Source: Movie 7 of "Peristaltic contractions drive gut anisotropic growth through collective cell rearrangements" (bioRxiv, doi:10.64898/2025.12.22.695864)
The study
The authors culture pieces of caecum, a paired straight gut tube branching from the main tract, from chicken embryos. They alter gut movement or cell proliferation with drugs and measure movement and growth in length and width.

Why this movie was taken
It is one of three matched recordings of fragments in DMSO (control), nifedipine (L-type calcium channel blocker) or aphidicolin (DNA polymerase inhibitor, used to stop cell proliferation). This one is the aphidicolin condition, labelled "E10 (Aphidicolin)". It shows one embryonic day 10 fragment called P2, the second most proximal of eight pieces cut along the caecum, lying on a glass-bottom dish at 38.5 °C. Concentration is given as 5 µM in the methods and 10 µM in a figure legend. Single greyscale view from above on a stereomicroscope; no fluorescent marker is described. One image per second; the printed clock runs from 00 min 00 sec to 09 min 59 sec. No scale bar is shown.

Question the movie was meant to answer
Does a caecal fragment in aphidicolin show any contractile movement over about ten minutes, and if so, when and where?

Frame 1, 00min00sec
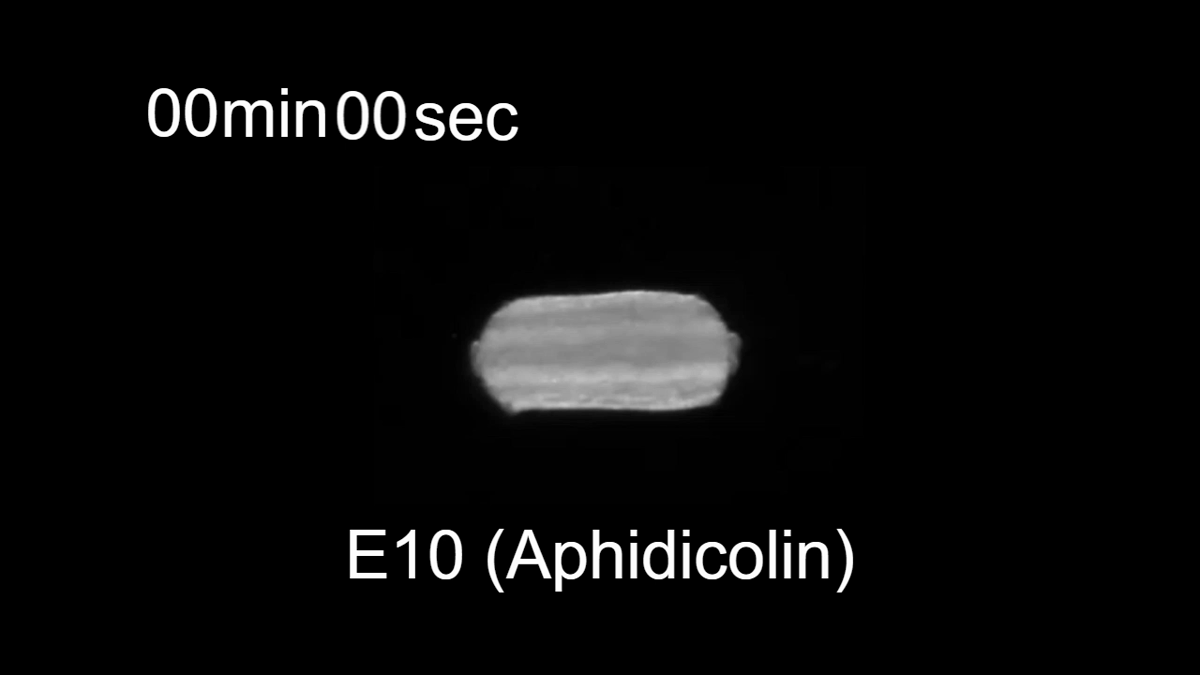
This is a short piece of embryonic caecum: an inner epithelium around a lumen, wrapped in mesenchyme in which smooth muscle is differentiating. In chick gut of about this age, other work shows that circular muscle already contracts spontaneously. The activity is myogenic: calcium enters through L-type channels, spreads between coupled muscle cells and drives a travelling ring of constriction, with little need for enteric neurons. Aphidicolin blocks replicative DNA polymerases and so stalls cells in S phase, but it has no direct reason to silence calcium channels or actomyosin. The recording therefore tests whether muscle keeps contracting while proliferation is inhibited, which matters if movement and cell division are to be separated as drivers of growth.

At the start the fragment shows no obvious ring of constriction: its flanks run nearly parallel, with only a gentle undulation along one side. The lengthwise bands, made by light scattered from unlabelled tissue, probably reflect the layered wall and the lumen. The cut ends have rounded over, and small lobes bulge from the middle of each, probably inner epithelium or mesenchyme squeezed out as the outer wall drew in. The muscle could be between contractions or inactive; a single frame cannot separate these, nor reveal its resting tone.

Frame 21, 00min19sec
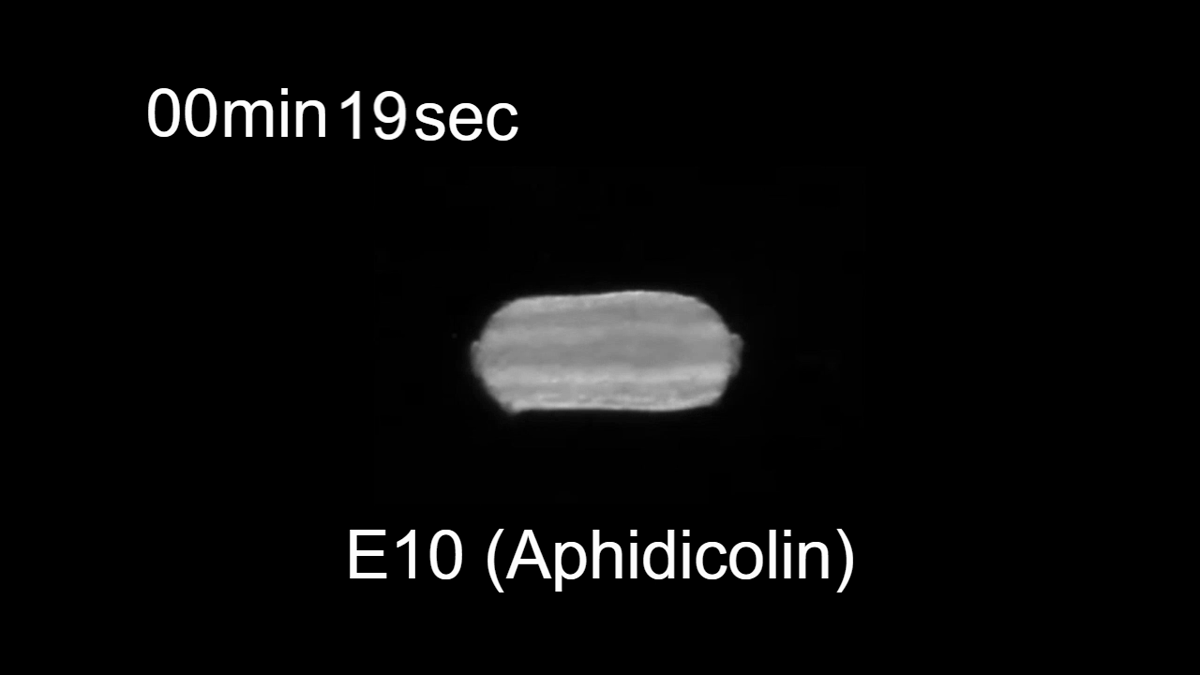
The circular muscle stays quiet for most of this interval, then probably begins to contract at one end. Through about 15 seconds the flanks, inner bands and end lobes hold their positions. By 19 seconds, at the end without the small tag of tissue at its corner, one shoulder slopes in slightly more and the lobe sits a little further out, while the middle and opposite end are unchanged.

A local tightening of the muscle ring would do both, narrowing the wall and pressing the soft contents out through the cut opening. A rise within a few seconds, confined to one end, fits muscle activation better than growth or drift of the whole piece. If so, muscle in aphidicolin can still be excited. The shift is very small, though, and a slight tilt of that end could look similar; spread along the tube or relaxation would settle it. Which end is proximal is not marked.

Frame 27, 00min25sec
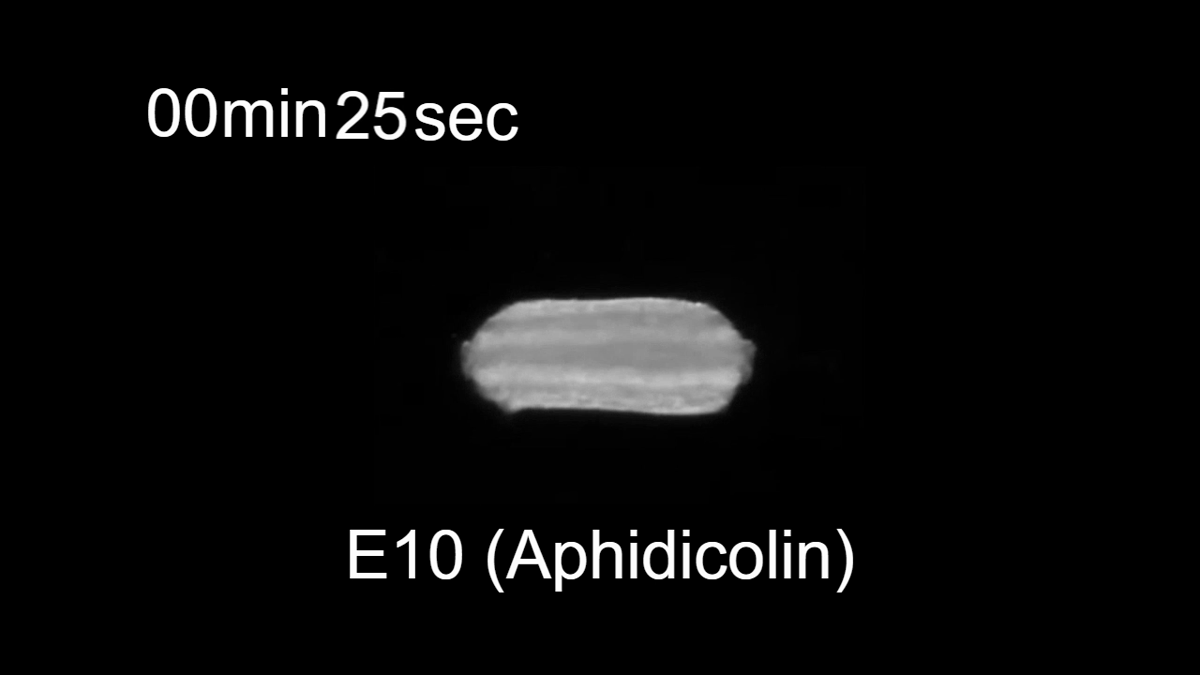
The circular muscle now contracts clearly, and the ring of activity probably travels from the untagged end toward the tagged one. By 21 seconds the half nearer the untagged end has narrowed by several percent. By 23 seconds that half has partly widened again while the tagged half draws in, and the fragment, end lobes included, is about a tenth longer. By 25 seconds it has shortened slightly and the tagged half has begun to widen, so relaxation is starting.

Wall tissue is nearly incompressible, so a tightening ring pushes tissue lengthwise, which explains why both ends move outward as the flanks narrow. This supports the earlier suspicion of contraction at 19 seconds over a tilt. Reversal within seconds rules out growth. Muscle exposed to aphidicolin can therefore still contract, and neighbouring cells probably pass the excitation along. Nothing here identifies the pacemaker or tests for neuronal input, and one event cannot show that the rate or strength is normal.

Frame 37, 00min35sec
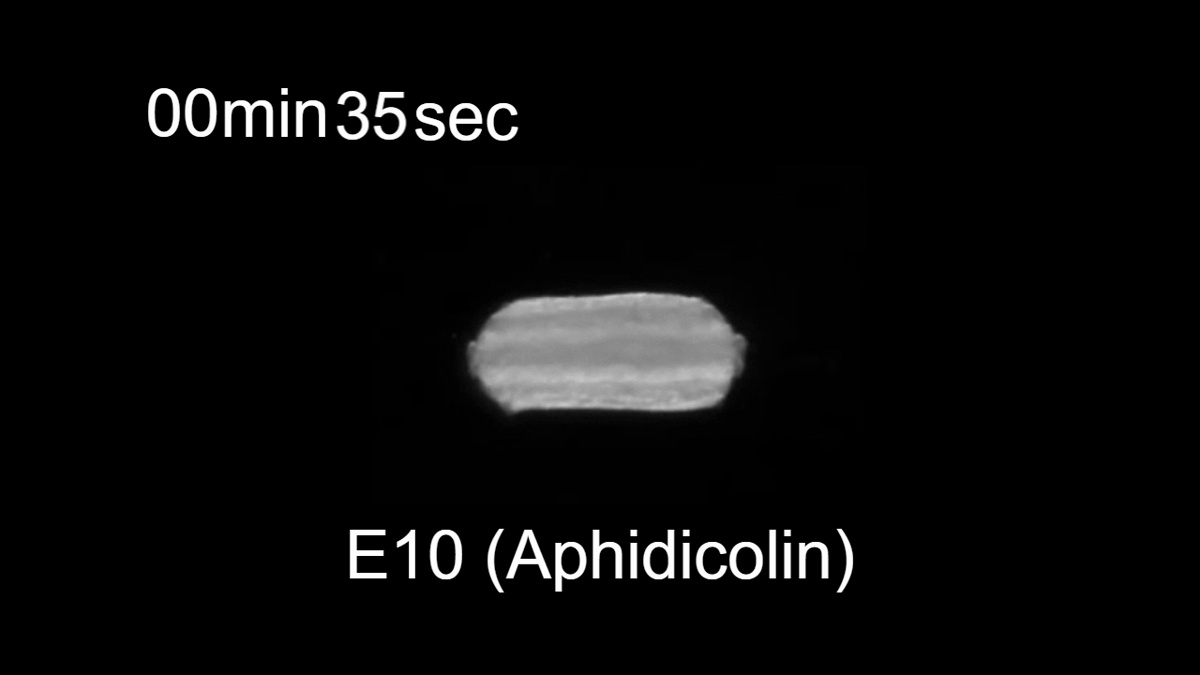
The circular muscle is now relaxing, and no second constriction starts. The fragment shortens by about 5% as both end lobes draw back toward the middle. Most of this happens early: nearly half of the shortening is over by 27 seconds, and the rest slows to a creep by 35 seconds. The tagged half, which contracted last, widens by a few percent, while the other half had already regained most of its width and barely changes.

Underneath, the muscle cells are probably clearing calcium and dephosphorylating myosin, so the ring loses tension and the stretched wall springs back. A fast start with a slow tail fits such viscoelastic recoil. Active shortening by longitudinal muscle could look similar, but in chick gut that layer generally differentiates later than the circular one, so recoil is likelier.

The muscle in aphidicolin can thus complete a contraction and relaxation. The interval to the next contraction will show whether it is rhythmic.

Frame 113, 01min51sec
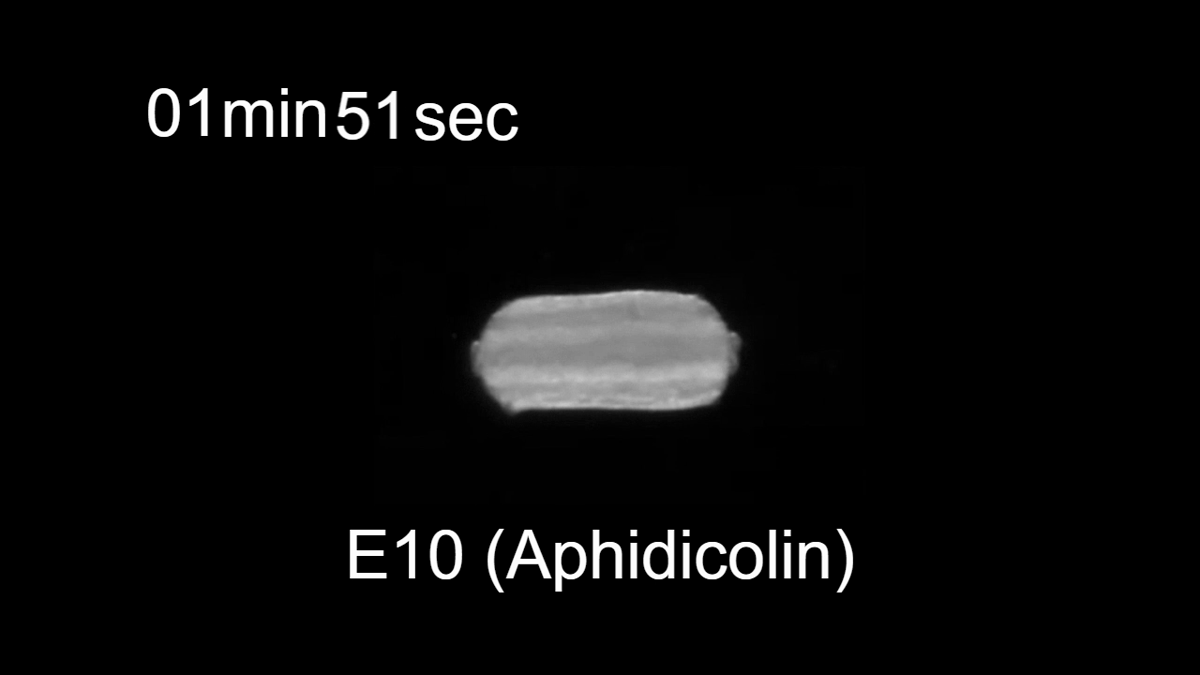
The circular muscle stays quiet, and the wall finishes a slow recovery from its single contraction. Between 35 and 111 seconds the fragment shortens by another 3% or so as both end lobes draw in, and it widens by about 1.5%, evenly along its length, until it is back at its starting dimensions. The shortening decelerates, so relaxation was still incomplete at 35 seconds. Passive viscoelastic recoil of the mesenchyme and fading residual muscle tone could both produce this tail. Slow rounding of the cut piece is also possible, but the deceleration after a contraction and the return to the starting length make recoil likelier.

No ring of constriction appears, and the fragment never re-lengthens. Because the first contraction left the tissue stretched for well over ten seconds, another of that size would have shown; a very weak, brief twitch could be missed. The gap between strong contractions is therefore at least 90 seconds. Whether such sparse firing is normal for this segment, or reflects the drug or cutting, needs the DMSO recording.

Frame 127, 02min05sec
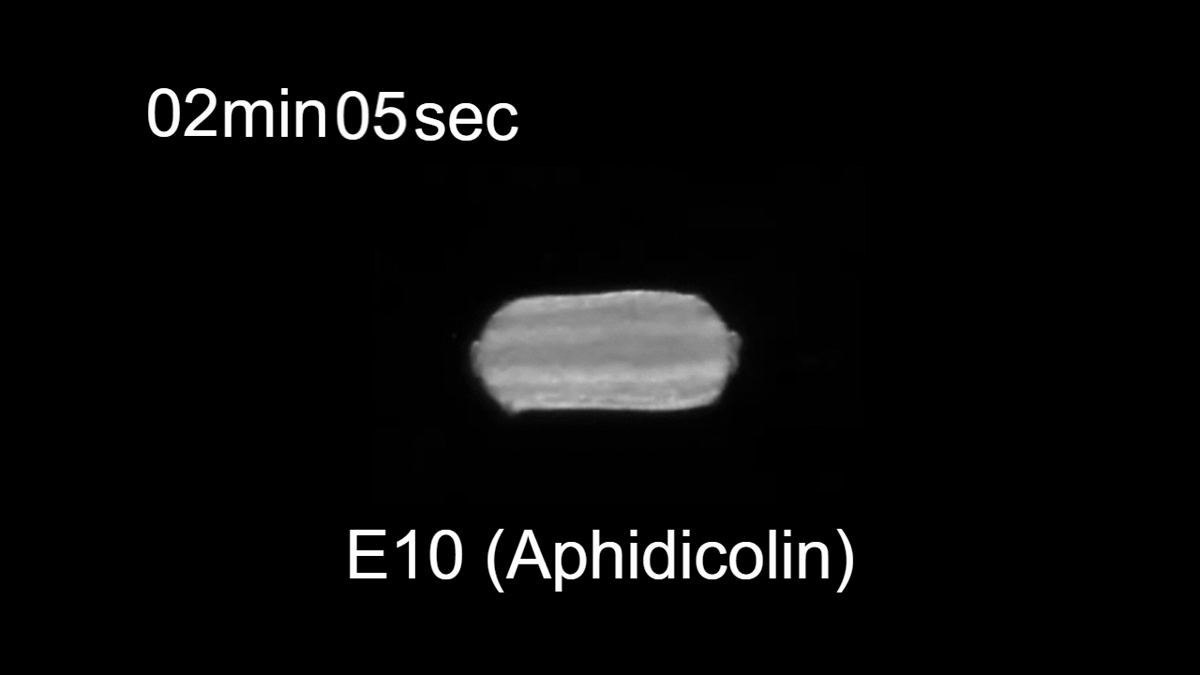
The circular muscle stays quiet for nearly all of this interval, and the wall now seems to have reached its resting shape. The flanks, inner bands and end lobes hold their positions, and the slow shortening seen up to 111 seconds is no longer detectable. That plateau fits recoil that has run its course better than ongoing rounding of the cut piece, although 14 seconds is too short to exclude a very slow change.

At 125 seconds the shoulder at the untagged end may slope in slightly more, much as it did just before the first contraction. The difference is close to the limit of what can be seen, so it is only a possible early sign of renewed activation there; narrowing and lengthening over the next few seconds would confirm it. Without that, the silence since the first strong contraction is now about 100 seconds.

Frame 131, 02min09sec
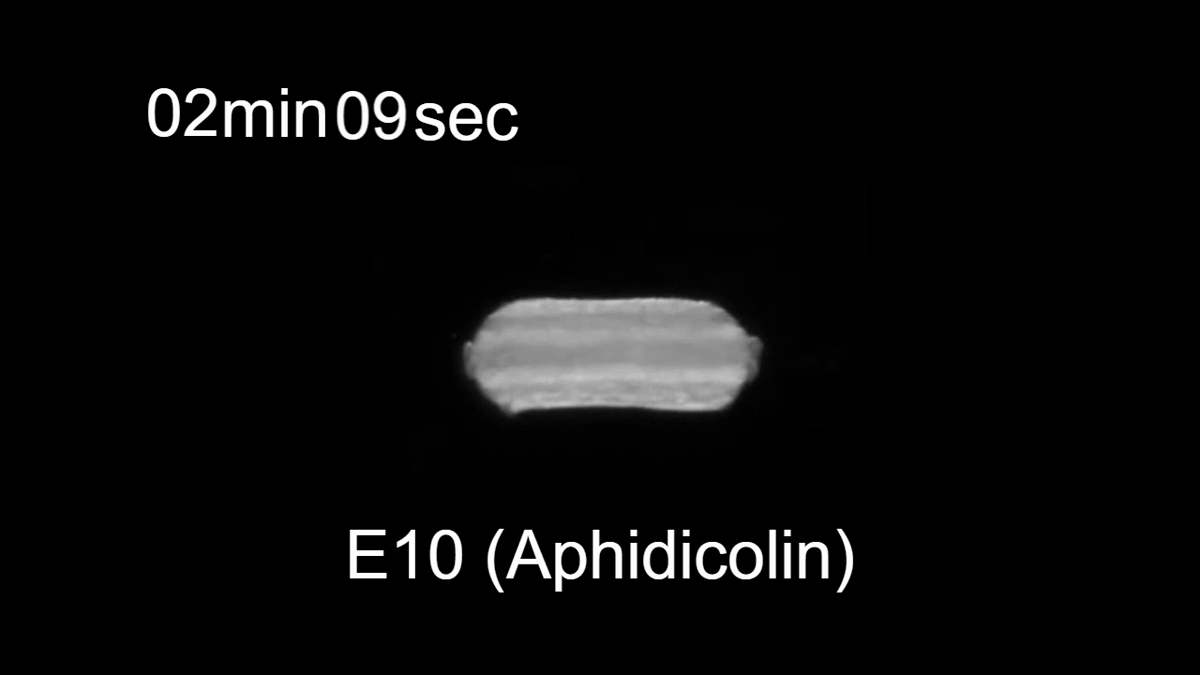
The circular muscle contracts a second time, and the constriction again starts at the untagged end and moves toward the tagged one. At 127 seconds the untagged end tapers and its lobe moves outward, confirming the faint sign at 125 seconds as early activation. By 129 seconds the flanks of that end have partly opened again, while the middle has narrowed by about 8% into a shallow waist and the fragment is about a tenth longer. The untagged end moves outward more than the tagged end, whose corner barely shifts, perhaps because tissue there grips the dish.

The two onsets are about 105 seconds apart, and the repeated origin suggests that muscle near the untagged end reaches threshold first, with excitation then passing between coupled cells. Lengthening similar to the first event argues against rapid fatigue. Muscle in aphidicolin can thus contract repeatedly, but a single interval cannot establish a regular rhythm.

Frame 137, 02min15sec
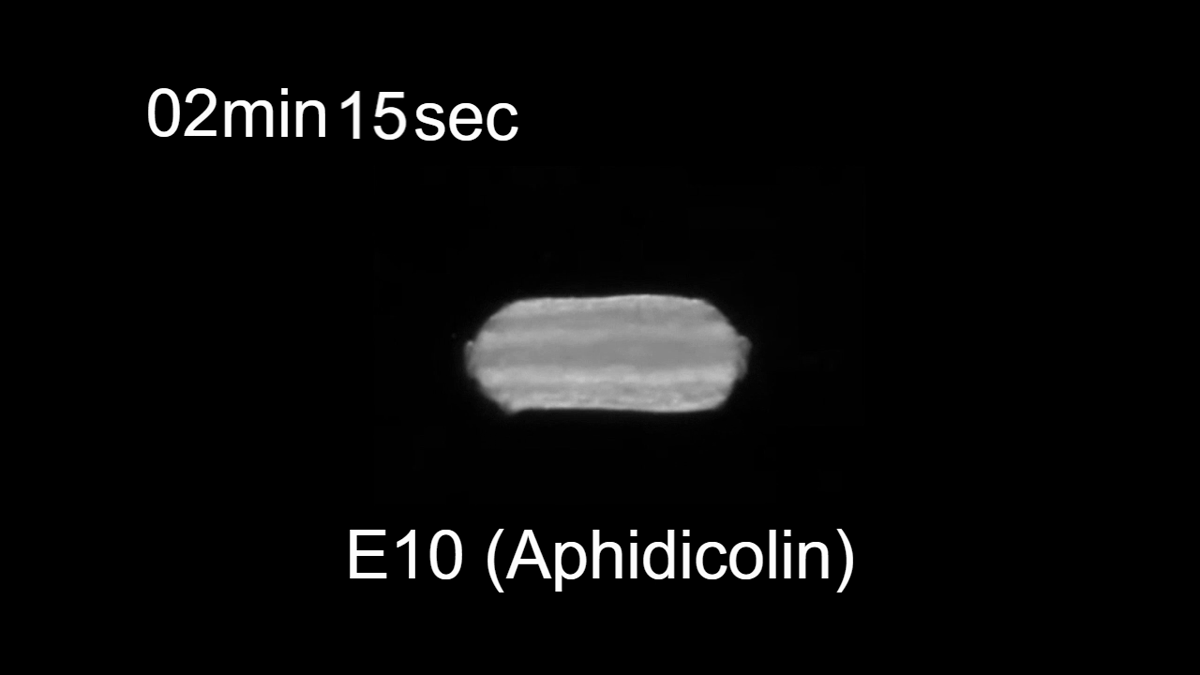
The second constriction finishes its passage to the tagged end, and the circular muscle then relaxes behind it. By 131 seconds the half nearer the untagged end has widened to within about 3% of rest, while the tagged half is at its narrowest and its lobe moves slightly further out. The fragment then shortens by about 5% by 135 seconds, most of it before 133 seconds, and the tagged half begins to regain width.

The ring therefore crosses the piece in roughly 4 to 6 seconds, similar to the first event. Widening behind and narrowing ahead fit excitation passed between coupled muscle cells better than simultaneous contraction. The fast-then-slow shortening again suggests falling muscle tension followed by viscoelastic recoil.

Most of the tagged lobe's outward movement came before the ring arrived, and even with the ring there it has moved only about half as far as the untagged lobe did at its peak, as in the first event. Timing therefore does not explain the lopsided lengthening; grip on the dish or a stiffer tagged end is likelier. Aphidicolin has not abolished propagation, but the control is needed to judge its speed.

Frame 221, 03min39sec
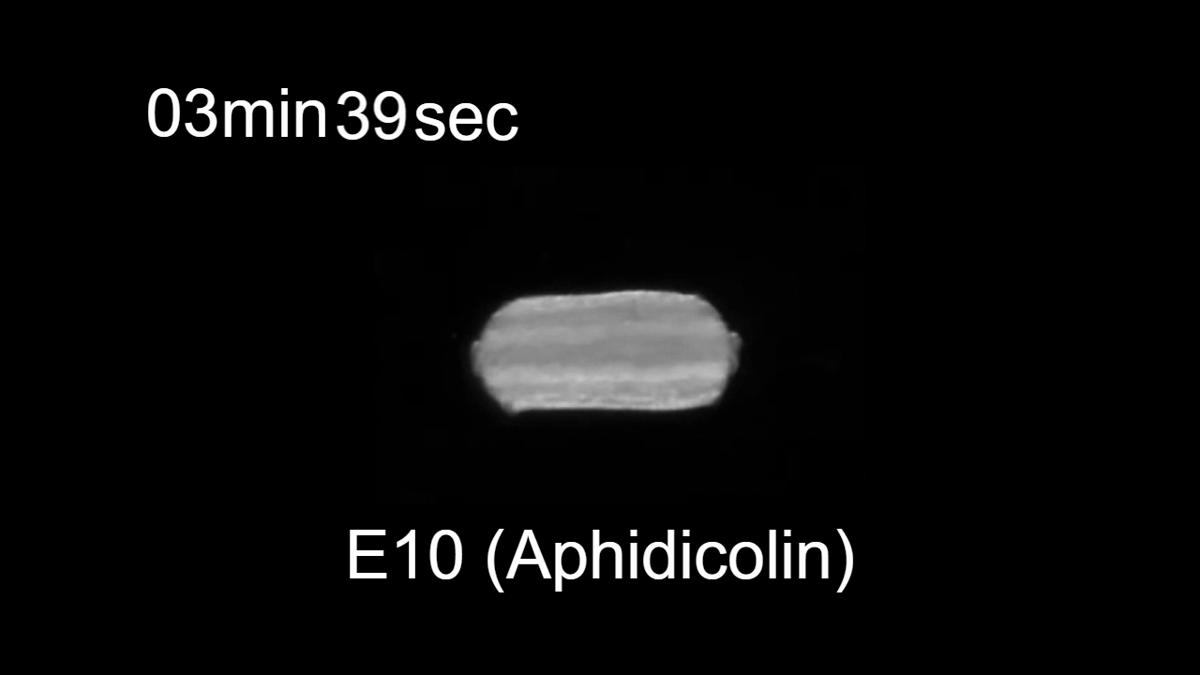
The circular muscle stays relaxed, and the wall slowly recovers from its second contraction. Between 135 and 219 seconds the fragment shortens by about 5% as both lobes draw in and its flanks widen by a couple of percent. Most of this shortening is over by 149 seconds and about nine tenths by 190 seconds, leaving only a slow creep back to the starting length. The earlier lengthening of about a tenth is thus fully reversed, as expected of passive viscoelastic recoil with residual tone fading away. A similar slow tail after both contractions makes gradual rounding of the cut piece less likely as the main cause.

No further strong constriction is evident, though a brief, weak twitch could be missed. The muscle has now been quiet for roughly 90 seconds since the second onset, still short of the previous interval of about 105 seconds. If a slow pacemaker near the untagged end sets the pace, another contraction might start around 230 seconds; its timing will test whether the activity is rhythmic.

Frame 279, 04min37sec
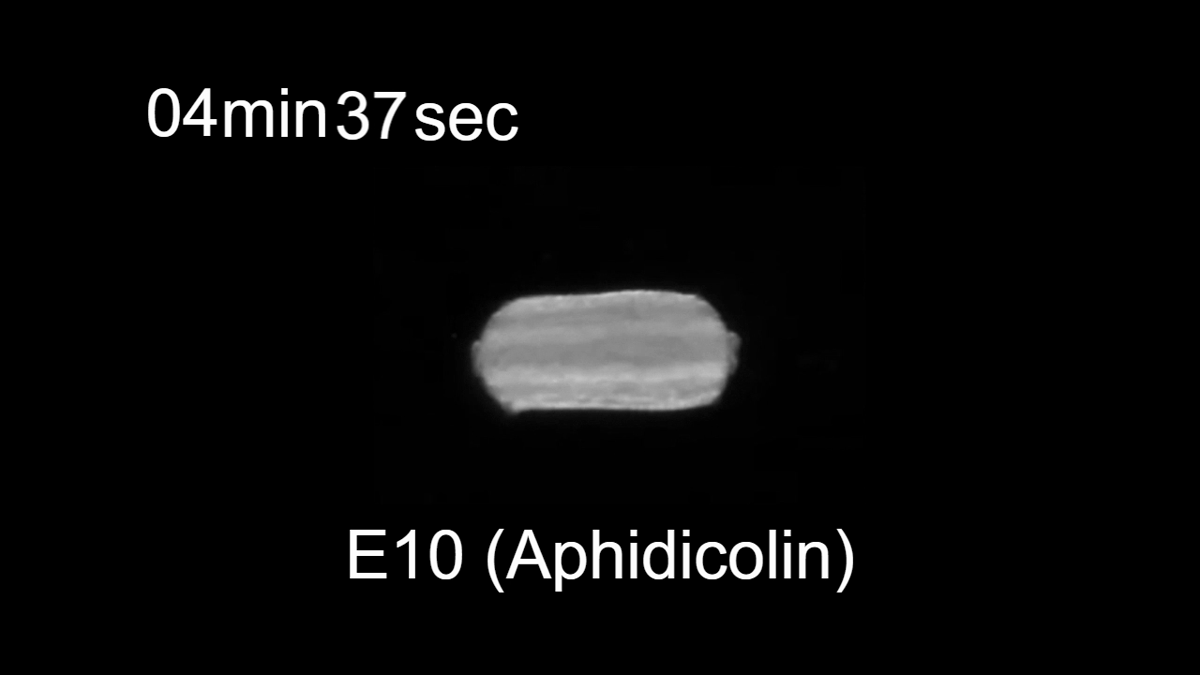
The circular muscle stays relaxed throughout, and the contraction that a steady pace would have placed near 230 seconds does not appear. The flanks and the shoulder at the untagged end, where both earlier rings began, show no pinch. A strong contraction would have left the wall measurably longer for tens of seconds, so one can be excluded, although a very weak or brief twitch could have been missed.

The silence since the second onset is now about 150 seconds, against the earlier interval of about 105, which argues against a regular rhythm at that period. The initiating muscle probably sits close to threshold and fires irregularly; declining excitability in the dish or a drug effect could also lengthen the gap, and only later events and the DMSO control can separate these. The outline is not perfectly fixed: the fragment creeps about 0.6% shorter and slightly wider, ending just below its length at the start of the recording. Recoil alone would stop at that length, so the very end of the tail probably includes a little rounding of the cut piece or loss of resting tension.

